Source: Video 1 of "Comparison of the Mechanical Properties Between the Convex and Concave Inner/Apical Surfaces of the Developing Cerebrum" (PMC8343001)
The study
The authors compare the mechanics of the apical (ventricle-facing) surface in two neighbouring regions of the embryonic mouse cerebral wall, the pallium (apically concave) and the ganglionic eminence (GE, apically convex), using atomic force microscopy, drugs and laser ablation.

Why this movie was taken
It is an example of the laser ablation test, used to assess tension in the apical surface. Cerebral walls from E13 R26-ZO1-EGFP mice are viewed en face, apical side up. ZO1-EGFP (grey) outlines the apices of neural progenitor cells as a mesh. Left panel: pallium; right panel: GE. A short 365-nm laser pulse is aimed at the midpoint of one boundary between two neighbouring apices. Labels in the opening frame mark the boundary that "will be cut" (yellow arrows) and the two vertices at its ends that "will be tracked" (white arrows). No drug is mentioned for this movie. Images were taken every 0.5 s; no clock or scale bar is visible in the frames supplied.

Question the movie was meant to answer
How do the vertices at the two ends of the targeted boundary behave after the laser pulse, and how do the pallium and GE compare?

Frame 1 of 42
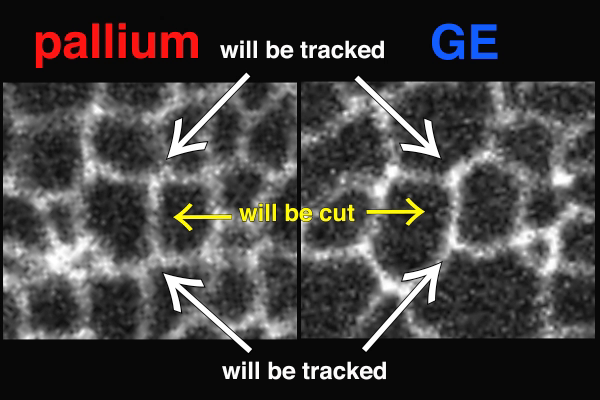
Neural progenitor cells in the E13 cerebral wall each send a slender apical process to the ventricle, and their endfeet tile that surface. What we see are those endfeet face-on: ZO1-EGFP sits on the cytoplasmic side of the apical junctions, so each closed loop of the mesh is one cell's apex and each node is a vertex where three or more cells meet. In progenitors like these, ZO1 helps couple the cadherin-based junctions to a circumferential actomyosin belt. Myosin II contracts that belt, so every boundary is pulled along its length by its own belt and resisted by its neighbours through the vertices.

The laser is about to cut one boundary in each region. If that boundary carries tension, its two vertices should spring apart, with the initial speed reflecting tension relative to local drag, so a faster recoil need not mean higher tension alone.

For now both meshes are intact. The targeted boundary runs unbroken between its vertices in pallium and GE alike, with ZO1 strongest at several vertices, particularly in the GE. Apices vary in size and shape, probably reflecting in part different cell-cycle stages. This resting pattern cannot itself reveal how hard either boundary is pulling; only the response to the cut can.

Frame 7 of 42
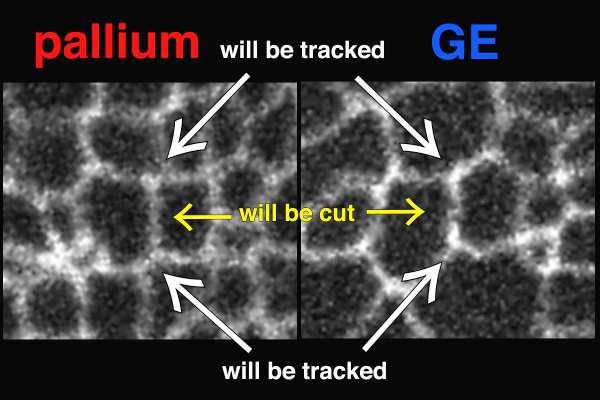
The apical mesh is still holding its resting shape in both regions: the marked vertices keep the same separation to within a few percent, with no progressive recoil, and the surrounding apices stay where they were. Each image is held for two frames, so this stretch covers only about 1.5 s. Over that time the pulls meeting at each vertex are close to balanced, whether the boundaries are under high tension or low. This gives the baseline for judging any later recoil, because slow apical remodelling by the progenitors is evidently not shifting these vertices on its own.

The targeted boundary stays continuous in both regions. In the GE its ZO1 looks patchier halfway along in the latest frame, but the signal averaged over the boundary is the same as at the start, so this is noise and not damage. Even a real loss of ZO1-EGFP would not by itself show that the actomyosin belt had been severed; the vertices would need to move apart.

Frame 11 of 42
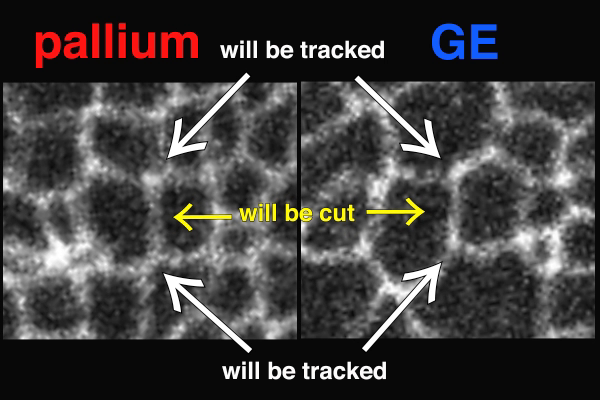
ZO1 has now dimmed along the targeted boundary in both regions, by about a fifth, before any clear movement of the vertices. The loss is local: it extends to the ends of the boundary and to borders of the two apices on either side, while junctions farther away keep their full signal. A general change of focus would have softened those as well. This is probably the first effect of the laser light, bleaching ZO1-EGFP or beginning to damage the junction; a small local shift in height of the apical surface is less likely, since both regions dim at their own target.

The targeted line is still continuous, and the marked vertices stay within or close to their resting range of separation, so neither boundary has visibly been released. Each one is probably still transmitting whatever pull its actomyosin belt generates, balanced at the vertices by the adjoining boundaries. The pallium and GE still cannot be ranked for tension. In earlier cuts by the same method, the 365-nm pulse was delivered while images were being acquired every 0.5 s (PMC5122735), which fits a signal change just ahead of recoil.

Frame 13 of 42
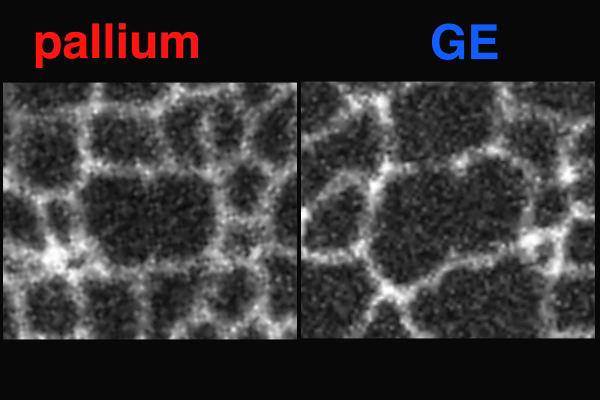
The laser has now severed the targeted boundary in both regions, and both recoil. ZO1 along each boundary has dropped to the level inside the apices, leaving each pair looking like one large apex. That does not show that the cells have fused, since ZO1-EGFP could be bleached or displaced while membrane remains.

Within this one new image, about 0.5 s after the last, the GE vertices have sprung apart by roughly half their resting separation, and the lower border, previously kinked inward at its vertex, has straightened. The pallial vertices have also separated, by about a quarter. The surrounding mesh gives way outward on all sides of each opening, more near it than far from it and more in the GE. This is the expected response if each cut boundary had been pulling its vertices together, probably through its actomyosin belt, and the neighbouring junctions now pull them apart unopposed.

Recoil in the pallium is thus smaller, not absent. Lower tension there is the simplest reading, but greater drag, stiffer surroundings or a less complete cut could also limit it. Bleaching alone can be excluded in either region, because it would not move the vertices.

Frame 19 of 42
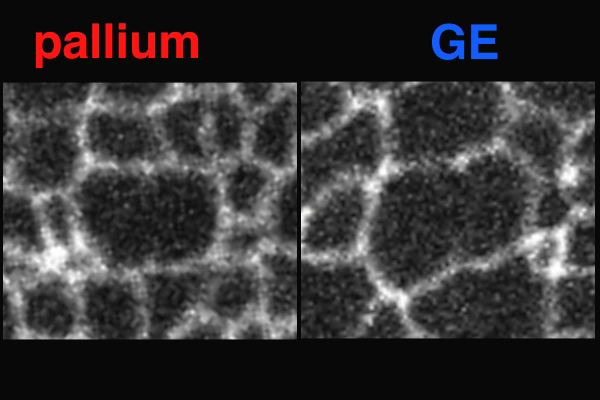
The apical network has passed from fast recoil into slower opening in both regions. Over these roughly 1.5 s the GE vertices have gone from about half to almost two-thirds above their resting separation, and the pallial pair from about a quarter to a third. Most of the movement therefore came in the first image after the cut, and what follows is a slower yielding. A burst followed by deceleration is what a stretched, viscously damped network does when one tensile element is lost: the neighbouring junctions shorten, straighten and shift until their pulls balance again. The lower GE border is now a smoother line, and apices around both openings have been carried a little farther outward, so strain is spreading to the neighbours.

The pallial movement follows the same pattern on a smaller scale: a distinct fast step, then slow opening.

ZO1 has not returned along either targeted boundary, and neither pair of apices is constricting, so there is no sign yet of junction repair or purse-string closure. The sustained displacement shows that load was released in both regions, though not that both cuts were equally complete.

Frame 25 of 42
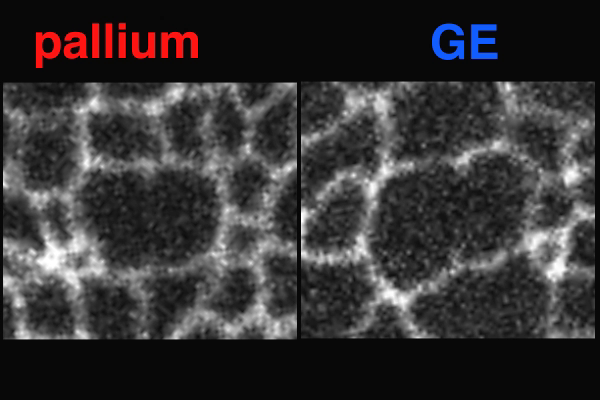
The apical network keeps yielding slowly. Over these further 1.5 s or so the GE vertices gain little, within the scatter of single images, while the pallial pair opens to nearly 40% above rest. Neighbouring apices drift outward by a trace more around both openings, so the surrounding junctions have taken the load but have not quite finished settling about 3 s after the cut first showed.

This refines the comparison. The two regions differ mainly in the first, fast step, which was nearly twice as large in the GE, and much less in the slow opening that follows. A pallial network with the same tension but higher drag would start slowly and catch up; the gap between the regions has narrowed only slightly, so lower tension in the pallium remains more likely, with stiffer surroundings or a less complete cut still possible.

Small inward points of ZO1 persist at the ends of the lost boundaries, clearest at the upper GE vertex. They are probably junction stubs, since no ZO1 line grows from them. In other epithelia, actomyosin repair usually takes tens of seconds or longer, so its absence here is unsurprising.

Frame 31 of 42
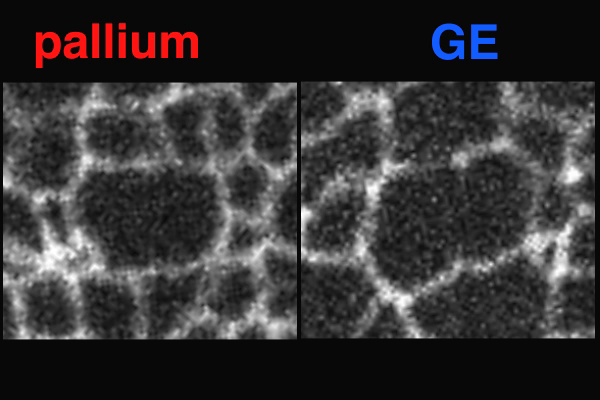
The openings in both apical meshes go on enlarging slowly, now about 4.5 s after the cut first showed. The GE vertices are roughly 70% farther apart than at rest and the pallial pair about 40%, each a few percent more than in the preceding images. The step is barely above the scatter of single images, but it continues the earlier trend, and the nearby junctions have been carried outward with it. On this timescale the surrounding junctions therefore behave less like a purely elastic frame that has settled than like a viscoelastic sheet that still creeps under load. Myosin-driven remodelling that would pull the vertices back together is not evident.

The regional difference still rests chiefly on the rapid recoil just after the pulse, since the slow creep is similar in the two.

No ZO1 line bridges either lost boundary, and the opened pairs do not shrink, so there is no sign of closure. Their borders stay continuous, so the slow enlargement is stretching and not a spreading tear. The upper GE vertex keeps its bright ZO1 spot, while the inward point at the lower vertex is harder to see.

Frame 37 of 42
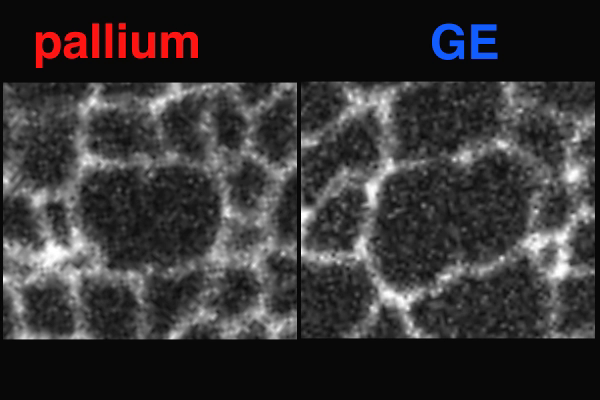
The apical network is now close to a new balance in both regions, about 6 s after the cut first showed. The GE vertices have crept slightly farther apart, to roughly three-quarters above their resting separation, while the pallial pair holds at a little over 40%. Neither pair draws back, so the progenitors are not yet regaining the lost contraction.

In the GE, ZO1 is continuous along the border beside the upper vertex, and its strength has not changed since the cut. The neighbouring junctions that took over the load therefore show no sign of tearing or of progressive ZO1 loss. ZO1 also stays concentrated at several surrounding vertices, but with no steady brightening that would suggest reinforcement under load.

The softer pallial borders in the latest frame are blurred across the mesh, so focus or noise explains them better than junction disassembly. No ZO1 line re-forms between either vertex pair. Any repair by the progenitors is probably slower than this recording, leaving the early recoil as the informative phase.

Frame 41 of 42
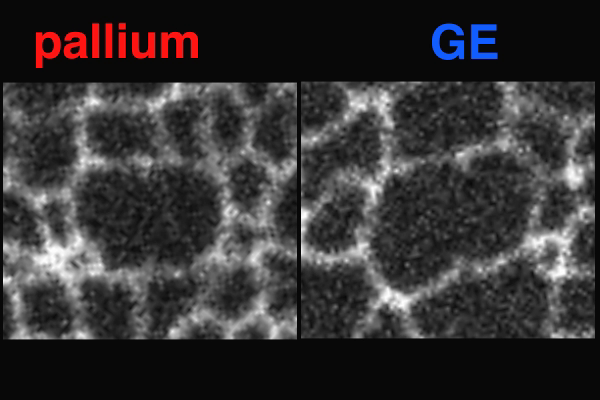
The apical network ends the recording still open, about 7 s after the cut first showed. The GE vertices are nearly 80% farther apart than at rest and the pallial pair about 45%, with no rebound in either; any change since the last few images is within their scatter. ZO1 briefly forms a clearer inward point at the upper GE vertex. This is probably the junction stub seen earlier, and with no line extending toward the lower vertex it is not evidence of repair.

The movie's answer lies mostly in the first image after the pulse. Both regions recoil, so both boundaries were under tension, and the GE vertices moved nearly twice as far in that step before both pairs crept on at a similar rate. Stronger pull along the GE boundary relative to local resistance is the simplest explanation; whether actomyosin or passive stretch supplies it is untested, because this example has no myosin inhibition. It compares one boundary per region, and a less complete pallial cut or stiffer surroundings could also limit recoil, so a regional difference needs many cuts.

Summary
Neural progenitor endfeet tile the ventricular surface. They are joined by ZO1-marked junctions, which in such cells are coupled to contractile actomyosin. Each boundary's pull is balanced at its vertices by adjoining junctions and the surrounding cell surface. The movie holds each 0.5-s image for two frames, so it spans about 10 s. For the first 2 s (frames 1–10) both meshes held their balance. At 2.5 s (frame 11) ZO1 dimmed by about a fifth along each targeted boundary and in borders beside it, with no clear recoil. By 3 s (frame 13) the boundary's ZO1 was gone in both regions and the vertices had sprung apart, by about half their resting separation in the GE and a quarter in the pallium. Both openings then enlarged more slowly, to nearly 80% and about 45% by 10 s (frame 41). There was no boundary re-formation, closure or spreading tear.

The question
In both regions the vertices separate abruptly after the pulse, then creep farther apart without returning. Frames 11, 13 and 19 show the fast phase, and frames 19 to 41 the slow one. The first step is nearly twice as large in the GE, while the later creep is similar, so the regional difference is set almost at once. The movie answers clearly for this pair of cuts, but only partly for the regions, because it shows one boundary from each, and the comparison of distances assumes equal magnification. The larger GE recoil fits greater pre-existing tension relative to resistance. It does not identify the source: junctional actomyosin and passive stretch of the convex surface are both possible. Lower tension, stiffer surroundings or a less complete cut could limit pallial recoil.

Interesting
First, the openings grow in two dimensions. The cut pairs also widen across the cut, by about 8% in the pallium and 14% in the GE, and surrounding apices are pushed outward by amounts that fall off with distance. Severing a boundary opens both cells' belts, so the whole pair may yield, or tension may be stored across the apical surface, as in frog epithelium (PMC6424563). The movement is clear, its cause is not. Strain maps around many cuts, in several orientations and with myosin inhibited, would help.

Second, ZO1 fades before recoil and over more than the aimed midpoint, and the vertices at its ends lose some ZO1 too. The laser probably bleaches more widely than it cuts. Membrane and F-actin markers, plus a bleaching-only control, would show how much was severed.

Third, recoil and contractility need not go together. In the paper's other movie, an E12 slice, the pallium curls strongly toward its apical side over an hour while the GE barely bends; such curling depends on myosin (PMC5122735). The GE may resist bending yet be under more tension. Pallial apices also look somewhat smaller, but denser ferret endfeet recoiled like mouse ones (PMC5122735), so packing alone is a doubtful explanation. Confidence is low; calibrated fields and separate estimates of drag and stiffness are needed.

